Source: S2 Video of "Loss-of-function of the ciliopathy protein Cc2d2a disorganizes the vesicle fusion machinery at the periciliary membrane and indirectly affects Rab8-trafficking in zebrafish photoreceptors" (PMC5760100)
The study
The authors examine how the small GTPase Rab8 and the ciliary transition zone protein Cc2d2a relate to vesicle trafficking toward the cilium-derived outer segment of photoreceptors, using live imaging and electron microscopy in zebrafish larvae.

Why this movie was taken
It is part of the basic description of Rab8 in living rod photoreceptors. An anaesthetised 5-day-old transgenic larva, apparently without the cc2d2a mutation (the caption does not state genotype), expresses two markers from the rhodopsin promoter: mCherry-Rab8a (magenta) and GFP-human Centrin (green), which labels the basal body (BB) and serves as a cellular reference. Single panel, single focal plane, spinning disk microscope, 60x objective. At the start a line marks the synapse and an arrow labelled BB points to one basal body; a second arrow later points to one photoreceptor. Acquired at 1 frame per second, displayed at 15 per second. Recordings are described as 10 min, but the file has about 300 distinct frames, so the span shown is unsure. No scale bar or clock is visible in the frames seen.

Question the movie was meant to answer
How does the mCherry-Rab8a signal behave over time in living rods, relative to the basal body and the synapse?

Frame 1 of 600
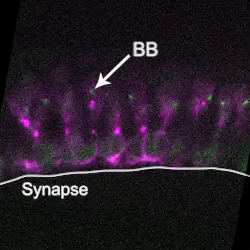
These larval rods are polarised sensory neurons: a photosensitive outer segment, built from a modified cilium, sits at one end and a synaptic terminal at the other, with the protein-making inner segment and nucleus between. Rods elsewhere are known to renew their outer segments continually, so opsin-bearing vesicles must leave the Golgi, reach the ciliary base and fuse near it. Rab8, when GTP-bound, associates with such carriers and helps them dock and fuse; Cc2d2a belongs to the transition zone just beyond the basal body. The movie asks whether Rab8a-positive membranes move, and between which ends of the cell.

At the start, Rab8a is already concentrated in discrete compartments. Centrin marks single basal bodies near the apical end of several rods, and one bright Rab8a punctum lies just beneath the arrowed basal body. Other puncta sit deeper in the inner segment, just apical to what are probably nuclei, which carry diffuse Centrin signal. Rab8a also follows thin strands of cytoplasm past these nuclei and accumulates strongly at the synaptic side, suggesting a role beyond ciliary delivery. The larger puncta are probably vesicle clusters or Golgi/endosomal membranes, though overexpression could enlarge them. One frame cannot show which are moving.

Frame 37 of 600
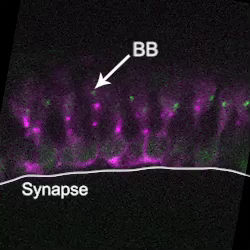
Some Rab8a-positive membranes are travelling along the inner segment while others stay in place, so these puncta appear to include mobile carriers. In the arrowed rod, the small deep punctum advances toward the basal body in about ten seconds, stalls, then slips back slightly. The brighter punctum just beneath the basal body nearly holds its depth, which argues against whole-cell drift. In the neighbouring rod, toward the leftmost group, a deep punctum also runs apically within the first ten seconds and then divides: a compact part stays at the new, more apical depth, while a dimmer part heads back toward the nucleus. One membrane can therefore send parts in opposite directions.

Such runs and pauses suggest motors rather than diffusion alone. In photoreceptors, microtubule minus ends lie near the basal body, so dynein could drive the apical runs, with kinesin or detachment accounting for reversals; neither is labelled here. The stationary punctum may be docked or a compartment held below the cilium, but no fusion is visible.

In the leftmost group, a deep punctum becomes diffuse and then sharpens again, most likely by leaving and re-entering the focal plane. The synaptic Rab8a pool persists, with no resolved exchange with the apical puncta.

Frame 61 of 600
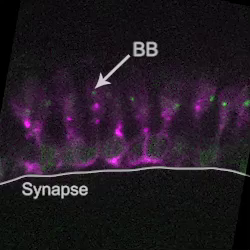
The small Rab8a carrier in the arrowed rod changes direction twice more, so its transport is bidirectional rather than steady delivery to the cilium. It first drifts toward the nucleus, then turns and runs apically, faster than it had retreated, to close much of the gap to the larger punctum, and finally slips back slightly. That larger punctum and the basal body stay put, so the carrier itself is moving. Such reversals fit opposing motors, probably dynein and a kinesin, sharing one cargo. The carrier approaches the larger punctum without visibly merging, and its slight dimming may be loss of focus.

In the neighbouring rod, toward the leftmost group, the two parts of the divided membrane behave differently. The apical one stays fixed, while the basal one continues to just above the nucleus, brightens there, and then loosens into a faint strand. Two fates so close together in one cell suggest that each part carries its own motors or tethers.

Elsewhere, Rab8a membranes change shape more than position: an elongated punctum becomes compact while its neighbour fades to a diffuse patch, and a punctum just above a nucleus broadens. Remodelling, tilting or movement through the focal plane could explain this. The synaptic pool persists, with no carrier seen travelling to or from it.

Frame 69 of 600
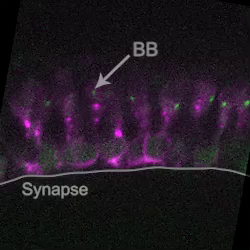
The arrowed rod's small Rab8a carrier now pauses. It holds nearly the same distance from the larger punctum beneath the basal body, with no merger, so a close approach has not led straight to delivery. It may be tethered, or its opposing motors may be balanced.

Elsewhere, Rab8a membranes reorganise largely in place. In the leftmost group of rods, the patch that had become diffuse gathers late in the interval into a compact punctum, while its bright neighbour barely changes. Just above a nucleus in another rod, a tailed punctum rounds up. The punctum at the apical end of a thin strand beside a nucleus fades, yet the strand and its synaptic pool remain, and no carrier can be followed down it.

Clustering of small vesicles, or a tubular membrane retracting, could produce the compact forms. Slight focal shifts remain plausible, particularly for the fading punctum, because a nearby faint basal body also varies in sharpness.

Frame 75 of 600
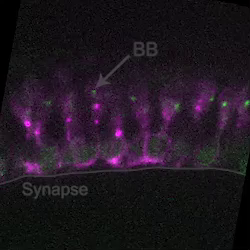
The small Rab8a carrier in the arrowed rod leaves its pause and creeps back toward the nucleus, so its close approach to the larger punctum was not a committed delivery. The gap widens slightly over several frames while the basal body and larger punctum hold position, which makes tissue drift unlikely. The shift is small and slower than the earlier apical run; weak plus-end pulling, probably by a kinesin, or slipping after a loosened tether could both produce it. The carrier also sharpens, so its earlier dimming was probably loss of focus rather than loss of Rab8a.

In the leftmost rods, the brightest Rab8a compartment rounds up in place from an elongated form, through membrane remodelling or a change in tilt. The neighbouring rod toward the arrowed one shows a more continuous Rab8a strand running basally from its punctum, but no carrier can be followed along it. The synaptic pools remain essentially unchanged.

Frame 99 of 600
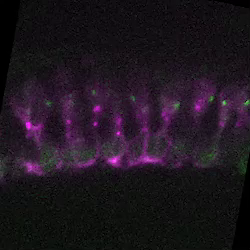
The clearest change is in the rod next to the arrowed one, on the side away from the leftmost group, where a large Rab8a compartment just above the nucleus appears to divide. It stretches along the cell axis over most of the interval. It then resolves into a small compact punctum left near its original position and a dimmer, elongated part closer to the cilium. This fits a membrane being drawn out toward the basal body, probably by dynein, and then thinning or splitting. A cluster of vesicles pulling apart, or a tilting tubule partly leaving focus, could look similar, and a faint strand between the parts means fission is not established.

In the leftmost group, one compact punctum loosens early into a branched patch that seems to touch its bright neighbour and stays that way, so clustering there is reversible. The arrowed rod's small carrier pauses again, holding its distance from the larger punctum without merging. Synaptic Rab8a persists, with no visible exchange.

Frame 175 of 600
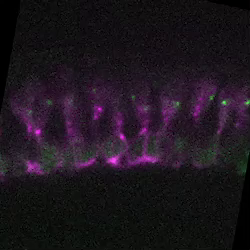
The arrowed rod's Rab8a carrier makes its closest approach yet to the larger compartment beneath the basal body. It advances apically until the two nearly touch, backs away, then returns to form one lobed structure with it by the end. Meanwhile the larger compartment itself resolves into two puncta and draws together again. It is therefore probably a cluster of membranes rather than the single docked body suggested earlier. The contact could be tethering or fusion; overlap cannot separate these.

In the leftmost group, a small punctum leaves the branched patch and moves basally to the nucleus. It then appears to reverse and rejoin its bright neighbour, if it is the same punctum throughout. This extends bidirectional transport, presumably by dynein and kinesins, to the perinuclear region.

In the rod beyond the arrowed one, the compact punctum slides late onto the nucleus's shoulder, in line with the strand toward the synapse. No carrier is seen reaching the persistent synaptic pool.

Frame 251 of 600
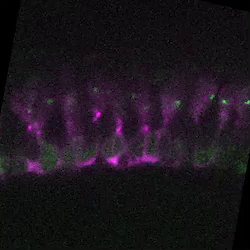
The larger Rab8a compartment in the arrowed rod is itself mobile: it moves slowly toward the nucleus and then levels off while the basal body holds position, so it is not permanently docked below the cilium. A smaller punctum on its basal side separates and draws close again more than once, so the contact looks like loose tethering rather than completed fusion. A dimmer carrier leaves that side early, moves in steps most of the way to the nucleus, with at least one brief reversal, and fades from view. A faint punctum then appears beneath the cluster, and the cluster's basal edge briefly enlarges, as a returning carrier would cause, though the identity is unsure.

In the next rod, away from the leftmost group, the punctum on the nucleus's shoulder lingers and then runs apically within several seconds, stacking beneath the apical remnant to form one bright, elongated compartment. Dynein probably drives this return. The apparent division was therefore reversible, and this punctum was not seen going on to the synapse.

In the leftmost group, the bright punctum stretches briefly toward the nucleus, then dims while its neighbour brightens and becomes compact. Membrane exchange is possible if they share a cell, as is focal change. Synaptic Rab8a remains in place.

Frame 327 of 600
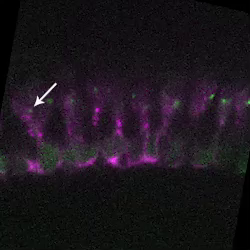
The newly arrowed rod, in the leftmost group, shows the clearest sign yet of rapid movement toward the cilium. Its bright Rab8a punctum first shifts slightly toward the nucleus, then rises and brightens beside its neighbour. Late in the interval it abruptly loses much of its brightness as part of its membrane strings out toward the basal body, covering about half the remaining distance in two to three seconds. That patch then pauses and creeps more slowly apically, still short of the basal body. The handover is visible across successive frames, so an apical run is more likely than a separate membrane entering focus, and dynein probably drives it. A dimmer remnant stays behind, and no fusion is seen.

In the originally arrowed rod, the larger compartment moves back toward its basal body, so its earlier retreat was reversible. A smaller punctum separates basally, then reconnects through a trailing string, again suggesting tethering.

In the next rod, a Rab8a streak extends onto the nucleus's shoulder while the main compartment draws apically. The streak fades, and a punctum then reappears apically beneath its partner. This second such excursion supports repeated bidirectional travel along the nucleus. Synaptic Rab8a remains in place, without visible delivery.

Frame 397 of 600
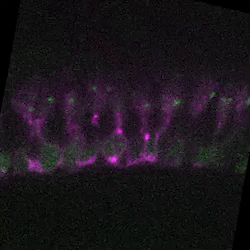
The rod beside the originally arrowed one, away from the leftmost group, makes its deepest Rab8a excursion yet toward the synapse, and then retraces it. Its lower punctum stretches onto the nucleus's shoulder and sheds a small carrier, leaving part behind. The carrier slides about halfway down the nucleus, along a thin strand reaching the synaptic layer, and stops. Within several seconds it returns along the same path and rejoins the membrane above the nucleus, which brightens sharply. So this carrier was not delivered to the synapse. A switch from kinesin to dynein would explain the turn, but neither motor is labelled.

One rod further along, a punctum holds still at first, then moves basally over about 25 seconds, stops and brightens just above the nucleus, at the entrance to its own strand. This probably reflects a kinesin-driven run ending in a pause, with added membrane or better focus explaining the brightening.

In the leftmost group, the deep punctum at the nucleus moves apically into more diffuse patches, consistent with movement toward the cilium. In the originally arrowed rod, the lowest punctum of the trailing string slips toward the nucleus and fades; the rest draws together into a compact, lobed cluster that drifts basally. Synaptic Rab8a persists.

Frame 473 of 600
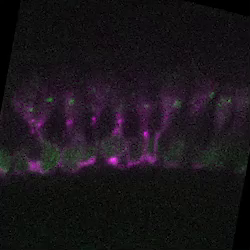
Part of a Rab8a membrane runs toward the cilium early in this interval. In the rod beside the originally arrowed one, the bright punctum just above the nucleus stretches and splits; its upper part moves apically within about eight seconds and joins the more apical membrane, while the lower part stays and loosens into a patch on the nucleus's shoulder. The two remain linked as a column along the cell axis. A dynein-driven run of part of the membrane would explain this; no renewed descent toward the synapse is seen.

The originally arrowed rod's lobed cluster also divides. A small part moves toward the basal body and then hovers as a dim punctum above the main one, which becomes compact at nearly the same depth. So the cluster gets smaller at least partly by losing membrane apically, rather than by fusion alone; its basal body also fades, so focus contributes. In the leftmost group, small puncta again become compact and bright for a time. In the rod between this group and the originally arrowed one, diffuse Rab8a gathers into a compact punctum slightly closer to its basal body, which then holds position, probably by clustering after a short apical shift.

One rod beyond the dispersing one, the punctum remains near its strand's entrance, creeping slightly apically, so its earlier basal run has not continued. Synaptic Rab8a persists.

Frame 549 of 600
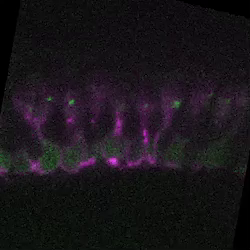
Rab8a membranes spread along the inner-segment axis in two rods, but none is seen completing a run to the cilium or the synapse. In the rod beside the originally arrowed one, the column extends a little further toward the basal body, and late on its lower patch is drawn up off the nucleus's shoulder to form one straight, elongated compartment. Dynein pulling membrane apically would explain this.

One rod further along, the bright punctum rises slightly, creeps basally for longer, then resolves into two closely spaced puncta, one near its earlier, more apical depth. Opposing motors probably stretched the membrane or separated clustered vesicles; fission is unproven.

The originally arrowed rod's punctum fades gradually in place. Its basal body is also barely visible, so loss of focus is as likely as fusion or dispersal. In the leftmost group, small puncta loosen into diffuse patches, while the nearby rod's compact punctum stays below its basal body. Synaptic Rab8a remains stable.

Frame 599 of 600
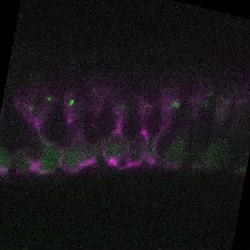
Rab8a membranes are still being remodelled along the rods' long axis as the recording ends, without a visible delivery. Two rods along from the originally arrowed one, the two closely spaced puncta rejoin into a single rod-shaped compartment. This draws up into a compact, more apical punctum, then extends a bent tail back toward the nucleus. The earlier separation was therefore probably stretching or unclustering rather than lasting fission; dynein and kinesin pulling on shared membrane would explain the sequence. One rod further out, a small punctum travels down the tapering inner segment for about 25 seconds, turns where the cell narrows, and climbs back faster, another reversal in the same cell region.

In the rod between the first two, the column persists above the nucleus, becomes more even and late on sends a thin strand toward the basal body. In the leftmost group, diffuse Rab8a regathers into a compact punctum, so clustering again reverses. The nearby rod's punctum stays put, while faint Rab8a bridges the gap to its basal body. The originally arrowed rod's punctum is lost from view, possibly through defocus.

Overall, Rab8a membranes move bidirectionally and reshape in the inner segment. The synaptic pool stays in place with much smaller local fluctuations, though in most of the rods it dims gradually, probably through bleaching and focal drift.

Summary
Rods renew their outer segments by sending opsin-bearing membrane from the inner segment to the ciliary base, and in other work Rab8 coats such carriers and helps them dock and fuse there (PMC4617701). Here Rab8a marks puncta and columns between nucleus and basal body, plus a strong synaptic pool. All 600 frames are distinct, so at 1 frame per second the recording spans about 10 min, as described; one frame is about one second.

In the arrowed rod, a small carrier runs, pauses and reverses (frames 1–75), then touches a larger compartment below the basal body (by 175). That compartment moves toward the nucleus, partly back, and away again (175–397). The next rod's membrane divides, sends a carrier halfway down the nucleus and back (351–369), sends another part apically (402–408), then spreads into a column. A leftmost rod shows a fast apical run that stops short of the basal body (318–330). Dynein and kinesins probably drive these movements, but neither is labelled. By frame 599 several rods have blurred, the arrowed rod's punctum is lost from view, and the synaptic pool persists, dimmer in most rods and with some change of outline.

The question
The movie answers this largely. Rab8a is dynamic in the inner segment: puncta move both toward and away from the basal body, pause, and change shape. The clearest evidence is the arrowed rod, where the basal body serves as a fixed reference (frames 1–61, 175–251), the rod beside it (351–369, 402–408) and the leftmost rod (318–330). Rab8a stays enriched at the synapse throughout, where local signal fluctuates about half as much as in the inner segment once slow dimming is removed.

The movie does not show net direction, fusion at the cilium, or delivery to the synapse. Single-plane imaging, bleaching and slow defocus make disappearances and mergers ambiguous. Rhodopsin cargo and the cc2d2a mutant are in companion recordings, not here, so this movie alone cannot judge the role of Cc2d2a.

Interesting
1. The synaptic Rab8a pool persists while inner-segment puncta reorganise. In a companion recording, rods expressing tagged Rab3aa show it mainly at the synapse, and that study's caption reports no significant shuffling in the inner segment, so the shuttling is not a feature of every tagged Rab. Rab8a may serve a separate trafficking step at the synapse, or overexpressed protein may accumulate. I am confident of the enrichment but unsure of its function or turnover. Photobleaching the pool, and tagging endogenous Rab8a, would test this.

2. Rab8a compartments repeatedly stretch, separate and rejoin (frames 75–99, 175–251, 397–599). This could be tethered vesicles or a tubular Golgi or endosomal membrane under opposing motor pull; in zebrafish cones the Golgi lies just apical to the nucleus (PMC2880287), where many of these membranes sit. I am fairly sure of the shape changes, less sure of true fission. Fast volumetric imaging with Golgi and recycling-endosome markers, correlated with electron microscopy, would separate these.

3. Several puncta that reach the narrow part of the cell beside the nucleus turn back (leftmost group 106–160; the rod beside the arrowed one 165–240 and 351–369; a further rod 556–592). This could be a sorting point between ciliary and synaptic routes, or simple crowding. I am fairly confident of the reversals, less of the cause, with few rods. Volumetric tracking of many carriers, with opsin and synaptic cargo co-labelled and dynein acutely inhibited, would test it.

